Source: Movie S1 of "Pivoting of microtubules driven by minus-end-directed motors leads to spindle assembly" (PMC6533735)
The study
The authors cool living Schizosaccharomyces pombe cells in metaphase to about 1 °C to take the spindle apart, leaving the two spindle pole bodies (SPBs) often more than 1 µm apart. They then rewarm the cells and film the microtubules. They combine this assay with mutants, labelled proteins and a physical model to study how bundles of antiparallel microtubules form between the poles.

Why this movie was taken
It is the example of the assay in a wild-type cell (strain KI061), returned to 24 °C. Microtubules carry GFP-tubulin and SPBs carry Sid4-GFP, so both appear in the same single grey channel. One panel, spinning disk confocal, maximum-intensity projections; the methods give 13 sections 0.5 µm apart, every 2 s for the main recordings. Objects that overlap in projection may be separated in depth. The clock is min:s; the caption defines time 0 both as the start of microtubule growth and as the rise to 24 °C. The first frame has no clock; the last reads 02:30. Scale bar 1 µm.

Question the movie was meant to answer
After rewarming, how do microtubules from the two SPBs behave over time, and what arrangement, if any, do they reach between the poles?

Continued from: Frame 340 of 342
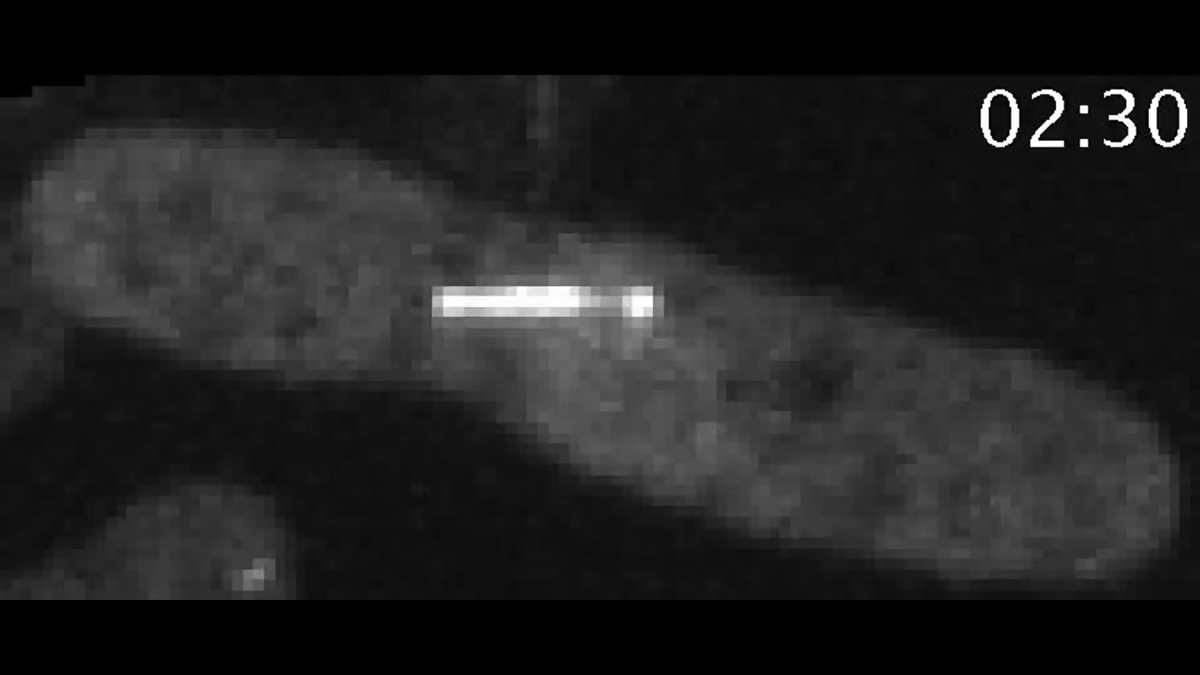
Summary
In closed mitosis, SPBs set in the persistent nuclear envelope nucleate microtubules from the nuclear tubulin pool. Before the clock starts, this cell has two separate SPBs, a diffuse GFP-tubulin pool and no lasting filament. The nuclear envelope probably holds the poles apart. The right SPB has a stub at 00:00 and the left follows within about 4 s, so both stayed competent in the cold. The left SPB grows a bright rod, probably several parallel microtubules, plus a faint strand; the right grows a fainter filament. All change angle, most likely by pivoting about their SPBs, but the poles remain unjoined at 00:52. The faint strand sweeps across to the rod and probably joins it by 01:06, as the rod turns inward. The filaments meet obliquely at 01:18. The link stays weak but unbroken, strengthens from 01:32 and is nearly straight by about 01:40, while the poles separate by roughly 15% with little change in the link's own length. From 01:52 the bright portion extends from about half to nearly two thirds of the pole-to-pole distance, mostly by 01:58. The straight bundle then holds to 02:30. Crosslinkers such as kinesin-5 Cut7, Ase1 or CLASP probably stabilise it, but are not visible here.

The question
Microtubules grow from both SPBs, swing through the nucleus, meet at an angle and rotate into one straight bundle between the poles, which persists to the end. The movie answers the visible behaviour and final arrangement clearly for this one cell: frame 193 (00:52) shows separate angled filaments, the frames from 01:18 to 01:40 show contact and alignment, and frames 283 (01:52) and 340 (02:30) show the stable bundle. It answers the mechanism only partly. Antiparallel polarity is inferred from the filaments' opposite origins, overlap is not resolved, and projection hides depth. Thermal pivoting, crosslinking and motor forces cannot be separated here. Two companion movies point to kinesin-5: a Cut7-GFP cell carries Cut7 on its filaments as they meet and align, and a cut7 mutant at 37 °C regrows microtubules that approach and cross, yet by its caption does not reassemble a spindle.

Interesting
1. The poles are unequal: the left SPB carries the brighter rod from a few seconds after warming, although the right stub shows first. In unperturbed mitosis the two SPBs carry nearly equal numbers of microtubules [PMC6468777], so chance in regrowth, or damage in the cold, may explain it better than a fixed difference between old and new SPBs. The asymmetry is clear, its cause speculative. Test: mark SPB age and γ-tubulin, and compare many cells.

2. Pole separation looks like a hinge opening. Before the link, both SPBs shift in the same direction with constant spacing, probably as the nucleus moves; only while the bend opens do they part, the left by about twice as much as the right, and the summed length of the two arms hardly changes. A stiffening bundle may push and deform the envelope. Confidence is moderate, because tilt could contribute. Test: track the SPBs in three dimensions with a nuclear envelope marker, with and without Ase1 or kinesin-5.

3. The nuclear tubulin pool shows no measurable depletion as the bundle grows: nucleoplasm and cytoplasm fade together, as bleaching would produce, and their ratio stays about constant. The mitotic cytoplasm stays free of filaments, while a neighbouring cell shows one by about 01:00, so warming alone does not restrict growth to nuclei; mitotic state probably does. Confidence is moderate for the constant ratio, low for the cause. Test: quantify free and polymerised tubulin with bleaching controls, and vary tubulin dosage.

